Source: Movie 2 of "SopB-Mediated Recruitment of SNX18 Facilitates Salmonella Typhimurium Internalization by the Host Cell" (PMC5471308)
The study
The authors ask whether SNX18, a host sorting nexin with SH3, PX and BAR domains, plays a part in the uptake of Salmonella Typhimurium by host cells. They use live imaging, SNX18 mutants, knockdown and bacterial mutants.

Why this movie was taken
It is a closer view, at higher spatial and temporal resolution, of one area of an infected cell. The cells are human HEK293 cells stably expressing EGFP-SNX18 (green, shows where the tagged SNX18 is), infected with wild-type S. Typhimurium SL1344 expressing mRFP (red, the bacteria; colour taken from the matching figure, not the caption). Single panel, confocal sections, live, 0.1 min (6 s) between frames. The printed clock runs from 0.0 to 3.0 min; the caption says 1-5 min post infection, so clock zero may not be the moment bacteria were added. The file has repeated frames. No scale bar is visible in the frames supplied.

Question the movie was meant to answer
Does the distribution of EGFP-SNX18 in the cell change when a bacterium meets it, and if so where, when and for how long?

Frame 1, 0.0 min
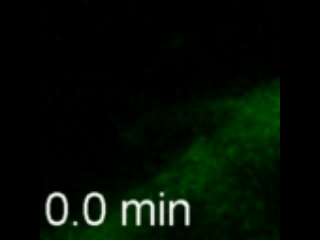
The HEK293 cell is at rest in this field, with its EGFP-SNX18 spread through the cytoplasm and no sign that it has gathered at the surface. The reporter is dim and finely mottled across the cell body, with no bright rim, ring or patch, as expected if most of it is soluble or loosely bound to small membranes. A much fainter haze lies just beyond the main cell edge, probably thin peripheral lamella or protrusions that fill little of the confocal section. No mRFP bacterium is visible yet, so this serves as the baseline.

From other work, SNX18 reads membrane through its PX domain, which binds phosphoinositides, and its BAR domain, which senses or bends curved membrane, while its SH3 domain binds partners such as dynamin and N-WASP. It can therefore link membrane shaping to scission and actin assembly. Salmonella injects effectors through its SPI-1 type III secretion system: SopE and SopE2 activate Rac and Cdc42, and SopB alters phosphoinositides, together driving actin-rich ruffles that engulf the bacterium.

The experiment asks whether this entry draws SNX18 from its dispersed pool to the contact site, and how briefly. Because the tagged protein is stably expressed, a local rise within seconds would more likely reflect recruitment, or cytoplasm and membrane piling into a ruffle, than new synthesis.

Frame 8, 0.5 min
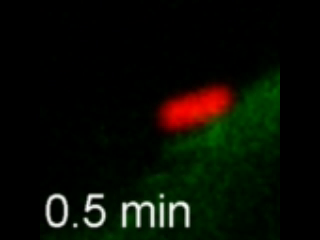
A single Salmonella has reached the HEK293 cell and gone from touching it to lying along its margin, while the cell has perhaps begun to respond beneath it. The bacterium enters the optical section at 0.2 min as a round profile, probably a rod seen nearly end-on. By 0.3 min one pole meets the cell edge, and over the next two time points the rod swings until its flank faces the cell. Such quick pivoting suggests a loose, reversible hold, with flagellar motion or diffusion turning the body; adhesins and the type III needle would normally secure it later.

By 0.4-0.5 min, EGFP-SNX18-containing cytoplasm extends farther outward under the bacterium, with a slightly brighter patch against its flank. This could be early effector-driven protrusion with some SNX18 recruitment, but a small focus shift or thicker cytoplasm would look similar. No SNX18 coat or cup surrounds the bacterium, which still appears to be outside.

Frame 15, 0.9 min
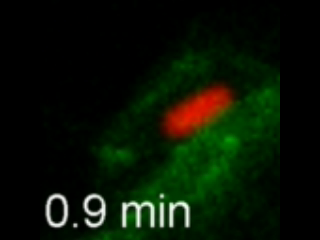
The HEK293 cell is now clearly responding, and probably raises a ruffle around the Salmonella. The bacterium settles along the margin by 0.6 min and then barely moves, so its earlier loose hold has become firmer docking, as expected if adhesins or the type III needle have engaged.

The brighter EGFP-SNX18 seen beneath the bacterium at 0.5 min spreads into a continuous strip along its cell-facing flank at 0.6 min, nearly twice as bright as the deeper cytoplasm, and sharpens into patches at 0.7 min. So the early signal grows rather than flickering out. By 0.8 min, bright patches lie deeper in the cytoplasm, perhaps SNX18 on membrane folds or vesicles, although these may not be the same patches moving inward. Faint signal beyond the bacterium then becomes a broken arc on its outer side by 0.9 min, separated from it by a dark gap. This spacious shape fits an effector-driven, actin-based ruffle better than a tight coat, though actin is unlabelled.

The arc could carry recruited SNX18 or simply cytoplasm filling the ruffle; a focus shift onto existing lamella could contribute. The bacterium is partly surrounded, but closure is not shown.

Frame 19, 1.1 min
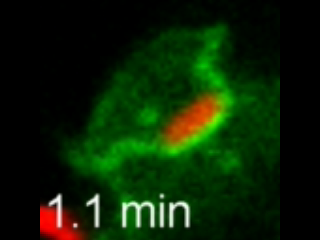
The HEK293 cell now concentrates EGFP-SNX18 sharply where it touches the Salmonella, the clearest sign of recruitment so far. At 1.0 min the broken arc has become a nearly continuous loop around the bacterium, so the ruffle is still growing, but the contact side is only modestly bright. Six seconds later a narrow, intense SNX18 band, nearly three times brighter than the cytoplasm behind it, follows the bacterium's cell-facing flank and continues from both poles as wavy ridges reaching the ruffle's outer corners.

Most patches deeper in the cell have faded, so cytoplasmic filling alone explains the band poorly. SNX18 has probably moved from the dispersed pool onto membrane altered by SopB or curved by the forming cup, although folded membrane seen edge-on could add brightness. One compact SNX18 spot persists just inside the cell beneath the bacterium, and another appears within the ruffle on its outer side; either could be a vesicle or a small fold. The weaker outer arc remains ambiguous.

The coat is one-sided: a darker space persists on the outer flank, so sealing is not shown. The bacterium has only begun to shift inward. A second bacterium has entered nearby, apart from this ruffle.

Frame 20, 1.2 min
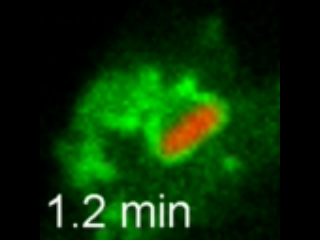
The HEK293 cell now surrounds the Salmonella with EGFP-SNX18 in this optical section, as the one-sided band of six seconds earlier becomes a rim around both flanks and both poles. The rim is brightest at the poles and where it meets the ruffle, and weakest along the middle of each flank, but it stays brighter than the cytoplasm all the way round. The cell-facing part is thinner and weaker than at 1.1 min, so its intense phase was brief.

The dim interior of the ruffle also fills with bright, irregular patches, and the bacterium shifts toward the cell body by less than a fifth of its length. The ruffle is probably folding inward over the bacterium, driven by actin remodelling, with SNX18 binding newly curved or phosphoinositide-altered membrane. SNX18 may be leaving the first contact site and binding elsewhere, but these frames cannot trace molecules from one to the other. A focus shift could contribute, since the ruffle's far corner fades and the second bacterium disappears.

The dark pocket beside the bacterium may be fluid between folds. A closed rim in one section fits a nearly complete cup or a new vacuole, but it shows neither what lies above and below nor scission.

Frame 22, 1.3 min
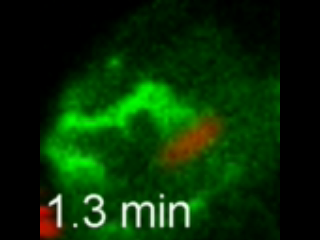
The HEK293 cell now concentrates EGFP-SNX18 in the folds of the ruffle rather than around the Salmonella. Within six seconds, the scattered patches give way to a thick, continuous ridge running from beside the bacterium's outer flank to the ruffle's far edge, with a second bright fold across a dark pocket. A dim sheet now extends beyond the ridge, so the ridge is probably an internal fold, or the wall of a fluid-filled space, rather than the cell's outermost edge. Actin-driven folding could bring this about, with SNX18 bound to the curved membrane, although stacked membrane could add brightness.

The cell-facing band and polar rims have nearly gone. The close coat was caught at only two time points, so its strong phase lasted somewhere between 6 and 18 seconds. SNX18 may have dissociated, but the bacterium's mRFP also drops by about a third in this one step, too abruptly for bleaching, so it has probably moved partly out of the optical section and could have taken its coat with it. It shifts farther toward the cell body, consistent with inward movement but not proof of sealing or scission.

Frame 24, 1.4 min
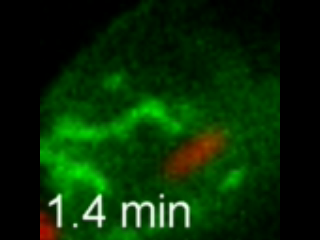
The HEK293 cell is already loosening its hold on EGFP-SNX18 in the ruffle folds, while the Salmonella and those folds move together toward the cell body. The ridge beside the bacterium's outer flank dims within six seconds and thins to a narrow, uneven line that is still continuous, so this second SNX18 accumulation peaks almost as briefly as the close coat. SNX18 has probably begun to dissociate as the folds relax or their phosphoinositides change, although folds tilting out of the section would also dim.

The faint outer sheet spreads farther outward as the bacterium moves inward. These opposing movements fit ruffle remodelling better than simple drift. The bacterium keeps roughly its previous mRFP signal and still has no SNX18 rim, which modestly favours loss of the coat.

The compact SNX18 spot on the bacterium's cell-body side, faint at 1.3 min, brightens again into a short streak. It has shifted inward by about as much as the bacterium while keeping a gap from it, as a vesicle, tubule or fold carried along with the entry site might. Its identity is unclear, and sealing remains unproven.

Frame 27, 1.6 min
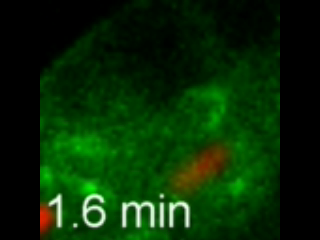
The HEK293 cell has largely dispersed EGFP-SNX18 from the ruffle folds, ending the second accumulation within about 12-18 seconds of its peak. The long ridge first fades to a faint trace along its old course at 1.5 min, while the Salmonella stays comparably visible, so loss of SNX18 from membrane is more likely than defocus alone. By 1.6 min only a diffuse patch remains, and mottled, cytoplasm-like signal fills the former dark pocket.

The ruffle is probably collapsing and its folds merging or flattening. Its outer sheet also thins from within: a darker hollow opens behind the sheet's still visible outer edge, perhaps where the veil is withdrawing or lifting out of the section. A weak SNX18 hook forms at the border of this hollow, beyond one pole of the bacterium, so local remodelling continues.

SNX18 loss is uneven. The neighbouring fold breaks down to compact spots, and the streak on the cell-body side shrinks to a spot of similar peak brightness. These could be vesicles or remnants of folds. The bacterium edges farther inward without regaining a close SNX18 coat. EGFP signal now overlaps one pole, consistent with cytoplasm above or below it, but entry remains unproven.

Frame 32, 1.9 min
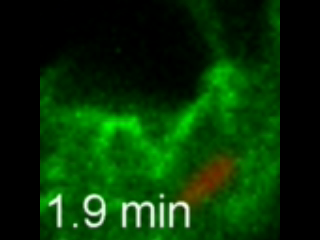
The HEK293 cell gathers EGFP-SNX18 a third time, now along a folded membrane front outside the Salmonella, so the dispersal at 1.6 min was a pause rather than the end of the response. At 1.7 min the weak hook beyond the bacterium's pole brightens, as does the diffuse patch left in the ruffle. Over the next 12 seconds both extend and join into a nearly continuous zigzag ridge.

The hollow in the outer sheet meanwhile darkens and widens until little of the sheet is left, bringing the ridge close to the visible margin. A thin SNX18-containing arm stands out from the corner where the hook was, bordering the emptied space. The sheet has probably retracted and buckled, with SNX18 binding the curved or phosphoinositide-altered folds, though a focus change could remove the thin sheet and sharpen folds seen edge-on.

The bacterium drifts inward by another fifth of its length and now lies behind the ridge, separated by dimmer cytoplasm-like signal and without its own SNX18 coat. This strengthens the case for internalisation, but vacuole sealing is still not visible. The spot on its cell-body side becomes diffuse, suggesting that structure is dispersing or leaving focus.

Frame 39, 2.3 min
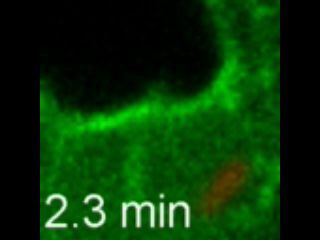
The HEK293 cell smooths its folded front into a continuous margin and keeps EGFP-SNX18 there longer than in the earlier pulses. By 2.0 min the last faint sheet has withdrawn from the notch, leaving the zigzag as the visible cell edge. The notch loses about 40% of its depth by 2.1 min, and the edge is a gentle curve with only a small bump by 2.3 min, probably as ruffle actin disassembles and tension pulls the folds flat. The cell also fills in behind the thin arm at the corner: the dark gap on its far side brightens to near cytoplasmic level, so the arm becomes part of a broad cell edge.

The SNX18 rim is about twice as bright as the cytoplasm behind it, which suggests membrane binding, although a steep edge seen edge-on would add brightness. The rim fades on the part nearer the Salmonella but strengthens on the part farther along the margin, so SNX18 is being redistributed along the edge rather than lost everywhere.

An inward-running SNX18 strand separates from the rim and fades, perhaps a resorbing fold or a tubule. The bacterium lies well behind the margin, still uncoated, so it is probably internalised. Its dimming mRFP could reflect focus or bleaching, and vacuole sealing remains unseen.

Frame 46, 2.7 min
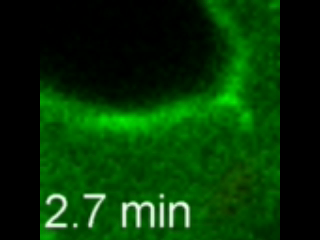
The HEK293 cell finishes smoothing its margin but still holds EGFP-SNX18 there, so this third accumulation has lasted about a minute since it began at 1.7 min, far longer than the close coat. By 2.5 min the small protrusion has sunk back and the neighbouring hollow has filled, leaving an even, concave edge, as expected if cortical tension levels the remaining folds. At 2.7 min the rim is broader and softer in places, yet its brightest part still stands more than twofold above the cytoplasm. An edge sloping through the section therefore explains the softening better than SNX18 dissociation. Its persistence without visible folds fits lipid-based retention, although curvature too small to resolve could also hold it.

At the corner nearest the Salmonella, a short SNX18 extension still points inward. It dims by 2.6 min, and its inner tip brightens at 2.7 min into a compact spot in line with the corner. This is most simply the end of the same fold or tubule, and budding is not shown.

The bacterium's mRFP fades almost completely while its position barely changes. It has probably moved above or below the section, though bleaching may contribute. No SNX18 coat returns, and vacuole sealing remains unproven.

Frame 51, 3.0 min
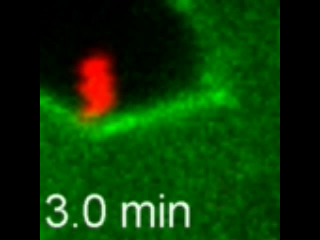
The HEK293 cell still holds EGFP-SNX18 along its smoothed margin when a bright Salmonella arrives pole-first, so this membrane meets a bacterium already enriched in SNX18. The rim sharpens again at 2.8 min and persists through 2.9 min, extending the third accumulation beyond a minute. Its earlier blurring was therefore probably a change in edge slope or focus rather than steady SNX18 loss. The corner's inward extension is missing at 2.8 min, but a short stub is back by 3.0 min, so it has not clearly pinched off.

The newcomer appears within one 6-second step. Its jagged outline suggests it was moving during the scan, as expected of a loosely held swimmer. SNX18 beside its pole was bright before contact, and the rim directly beneath the pole is no brighter than 6 seconds earlier, so there is no new recruitment yet. The margin is slightly notched there, and the neighbouring edge spreads outward diffusely; early remodelling or a focus shift could explain both.

The first bacterium is now barely detectable, leaving its vacuole sealing unresolved. Overall, SNX18 gathers for seconds close to the bacterium but much longer on the remodelled cell edge.

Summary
The HEK293 cell meets a Salmonella, raises a ruffle around it and redistributes EGFP-SNX18 in brief, local pulses. SNX18 starts dispersed in the cytoplasm (0.0 min). The bacterium touches the margin at 0.3 min and settles along it by 0.6 min. SNX18 brightens modestly beneath it from 0.5 min, and a loop of cell material surrounds it by 1.0 min. At 1.1 min SNX18 forms a sharp band on its cell-facing flank, and at 1.2 min a rim right round it in this section. That coat is mostly gone by 1.3 min, when SNX18 lies in ruffle folds that disperse by 1.6 min. From 1.7 min it gathers on a folded front, which smooths into a margin still enriched at 3.0 min, while the bacterium moves behind it and leaves focus.

From other work, injected effectors drive actin ruffling, SopB raises PI(3,4)P2-type signals in ruffles [PMC3136525], and SNX18 promotes macropinosome formation [PMC2966440] and binds dynamin-2 [PMC5891424]. Those links probably explain the pulses, but neither actin nor lipids are labelled here. Uptake is likely; vacuole sealing is unseen.

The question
Yes. EGFP-SNX18 changes from dispersed (0.0 min) to concentrated at the contact site, most convincingly at 1.1 min, when the band is nearly three times brighter than the cytoplasm behind it. The close coat is strong at 1.1 and 1.2 min only, so it lasts 6-18 seconds, beginning roughly 48 seconds after first contact. SNX18 then marks ruffle folds at 1.3-1.4 min and the remodelled margin from 1.7 min to the end.

The movie answers where and when well for one bacterium. Duration is less certain because focus varies and stacked membrane adds brightness. Companion movies help. In another cell expressing wild-type SNX18, a bacterium gains a similarly intense coat before SNX18 appears in nearby folds. With the R303Q mutant, cell material also rises around a bacterium, but the brightest signal beside it stays below twice the typical cell level, against nearly fourfold here. Geometry alone therefore explains the close coat poorly. It explains the margin less poorly, because mutant cell edges can also look about twice as bright as the interior. These are single cells, and none shows that SNX18 is needed for uptake.

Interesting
First, SNX18 stays for seconds beside the bacterium but over a minute on the margin, even after visible folds flatten. A companion wide view also shows cell margins lined with SNX18 for minutes. Different lipids or partners may hold it at each site, or edge geometry may sustain the margin signal. I am fairly sure of the difference, not the cause. Phosphoinositide probes, FRAP and the R303Q or BAR-domain mutants, imaged with a membrane dye through to the late margin stage, would test this.

Second, cell and bacterium both move. From 1.0 to 2.6 min the bacterium travels inward by slightly more than its own length, fastest at 1.1-1.6 min, straight after the SNX18 coat appears. The margin near first contact ends about two-thirds of a bacterial length farther out than it began. Engulfment thus seems to combine inward transport with cell advance. Confidence is moderate, since focus or cell height may have changed. Volumetric imaging with fixed substrate markers would separate the two movements.

Third, another bacterium touches the SNX18-rich margin at 3.0 min. Remodelled membrane might favour later invaders; in other work, ruffles stop swimming Salmonella and promote cooperative entry [PMC3406100]. One arrival may be chance, so confidence is low. Landing and entry rates at ruffled and quiet margins could be compared, adding non-invasive or non-motile bacteria as later arrivals.

